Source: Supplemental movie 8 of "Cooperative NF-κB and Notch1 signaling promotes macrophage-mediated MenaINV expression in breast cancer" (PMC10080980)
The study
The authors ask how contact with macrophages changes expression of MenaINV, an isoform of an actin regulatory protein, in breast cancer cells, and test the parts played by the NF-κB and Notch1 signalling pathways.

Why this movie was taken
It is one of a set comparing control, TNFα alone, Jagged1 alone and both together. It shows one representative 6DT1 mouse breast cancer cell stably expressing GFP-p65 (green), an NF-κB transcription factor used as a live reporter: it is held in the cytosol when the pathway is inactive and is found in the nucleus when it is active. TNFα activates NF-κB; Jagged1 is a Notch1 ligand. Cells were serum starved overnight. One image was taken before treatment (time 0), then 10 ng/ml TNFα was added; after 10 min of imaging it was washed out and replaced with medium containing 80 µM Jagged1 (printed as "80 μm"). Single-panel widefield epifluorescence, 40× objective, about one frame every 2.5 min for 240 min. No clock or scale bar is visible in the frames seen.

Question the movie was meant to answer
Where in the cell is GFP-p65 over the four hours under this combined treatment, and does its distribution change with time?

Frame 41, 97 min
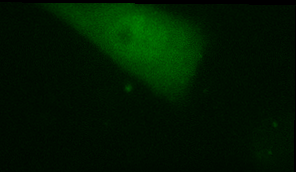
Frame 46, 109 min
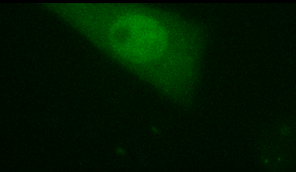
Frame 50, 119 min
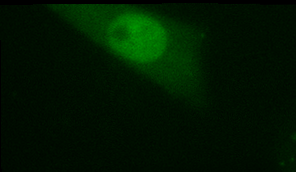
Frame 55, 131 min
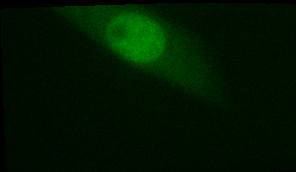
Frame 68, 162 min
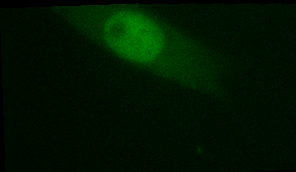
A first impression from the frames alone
Second p65 wave builds slowly, then becomes a plateau lasting about 2.5 h instead of a damped pulse. Seen: after a near-even split at about 73-85 min, p65 re-enters the nucleus over roughly 40 min, levels off near 130 min and is still nuclear at 240 min. The first entry took only a few minutes. Established: brief TNF usually gives one transient p65 pulse, and repeated pulses are expected under continuous TNF. Inference: the two waves may have different inputs, a fast TNFα-IKK input and a slow, maintained one (Jagged1-Notch1, cell-made cytokines or residual TNFα). The second would be a change of state, not an oscillation. The described Jagged1-alone cell also enters late and slowly, so the combined trace may be close to a sum of the two single treatments.

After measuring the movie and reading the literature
NF-κB partly leaves the nucleus, returns, stays
In one mouse breast cancer cell (1 of the 2 filmed with this treatment) given brief TNFα and then Jagged1, the signalling protein p65 entered the nucleus, partly drifted out over about an hour, returned over about half an hour and stayed until filming ended; why it returned is untested.

When TNFα reaches a cell, p65 enters the nucleus, induces its own inhibitor and is carried out again. The paper argues that Jagged1, through Notch, keeps p65 in. Its representative mouse cell does end with p65 nuclear, but it did not simply stay there. What follows is one cell, with no inhibitor; the one comparable cell from another line does not repeat it.

The nuclear/cytosolic ratio rises from 0.14 to 2.8, falls to about 1.2 near 78 min, climbs between about 90 and 124 min and stays near 2.8. Nuclear brightness falls by about a quarter and returns, and the nuclear share of the cell's light dips at 78 min and recovers in 8 of 8 analysis settings. So p65 moved; cytosol thinning alone does not explain it. The exit is partial. The second entry is slower than the first, but early timing is uncertain: the published '17 min' still matches frame 4, nominally 7 min.

Neither of 2 TNFα-alone cells shows a held second phase, although the mouse one responds weakly and starts to re-enter in the last minutes, which counts against needing Jagged1. With Jagged1 alone, at least 2 of 3 mouse cells in one field enter late; one neighbour, partly visible, is still dark when last clear. In the measured cell this runs from about 110 to 210 min, later than the re-entry here. The combined cell far exceeds the sum of the single-treatment cells at 130 min. The paper's human-cell means agree by eye: additive at 30-50 min, more than additive later. The human combined cell's ratio also dips and rises, but it spreads to nearly twice its area and its nuclear share never regains its peak, so the count is 1 of 2.

The paper describes retention throughout, plots a flat mean of nuclear brightness and shows this cell only at 0, 17 and 240 min; its blots sample 30 min and 4 h. Late holding is its headline; the exit and return are not mentioned. Fibroblasts are known to make second p65 peaks as high as the first, hidden in means, and long TNFα exposure gives a two-phase response. A broad second cycle or leftover cytokine therefore remains live.

I put about 45% on feedback exit followed by a Jagged1-dependent return. Seen: exit, return, holding in one cell. Untested: cause. The modest point is that 'retention' may sometimes be re-entry, which the authors' existing traces could settle.

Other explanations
1. Ordinary p65 oscillation with a broad second cycle, Jagged1 not needed (about 30%). For: GFP-p65 fibroblasts under TNFα have second/first peak ratios of 0.7-1, about 90 min apart and very heterogeneous (PMC3942427). Against: held phase of about 115 min without a comparable trough (lowest late ratio 2.47 against 1.16); TNFα was washed out.
2. Residual TNFα or cell-made cytokines (about 20%). For: chronic TNF gives a roughly 1 h peak then a protracted second phase in fibroblasts (PMC6514058); movie 6 re-enters at the end. Against: no second phase in mean 6DT1 10 ng/ml curve; whether that series was washed is not stated in its legend.
3. Shape, focus or cropping artefact as the whole cause (about 5%). Against: nuclear intensity and nuclear share move together in 8 of 8 settings. For: the cell is clipped and spreads at the trough; total signal changes; shape does explain movie 4's late rise.
4. Nuclear trapping by Notch intracellular domain without faster import: not separable here from new import.

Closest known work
PMC10080980 (source, opened): same late nuclear p65 under TNFα then Jagged1, described as retention without a dip.
PMC3942427 (opened at passages), nearest for the dip and return: second p65 peaks often as high as the first, about 90 min apart, and means that hide asynchronous cells. Differs: continuous TNFα, fibroblasts, no Jagged1, no single held second phase reported in the passages read.
PMC6514058 (opened at passages), nearest for the shape: chronic TNF gives early peak then protracted second phase; brief TNF about 1 h; p100 loss adds a late RelB phase. Population gel-shift, no Notch.
PMC11524587 (opened at passages): sustained, non-oscillating RELA in pancreatic cancer lines, linked to cell shape; no Jagged1.
PMC6289043 (opened at passages): Jagged1-expressing fibroblasts recruit Notch1, IKKα and p65 to a promoter in MDA-MB-231; no live timing.
Left as new: one cell in which exit and re-entry precede the holding under pulsed TNFα then Jagged1.
Not opened: PMC2747007, PMC4798970, PMC6587483 (titles/abstracts only); Shin et al. (source's ref 24) not found in search.

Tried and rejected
Movie 4 as a repeat: rejected on nuclear share. Simple sum of single treatments: rejected by movies and by-eye Fig 2B/2D. A third oscillation: autocorrelation of the detrended late residual is uninterpretable over so short a window, not claimed. Saturation, repeated frames: no sign. A published two-pathway stabilising mechanism: one search, no relevant hit.

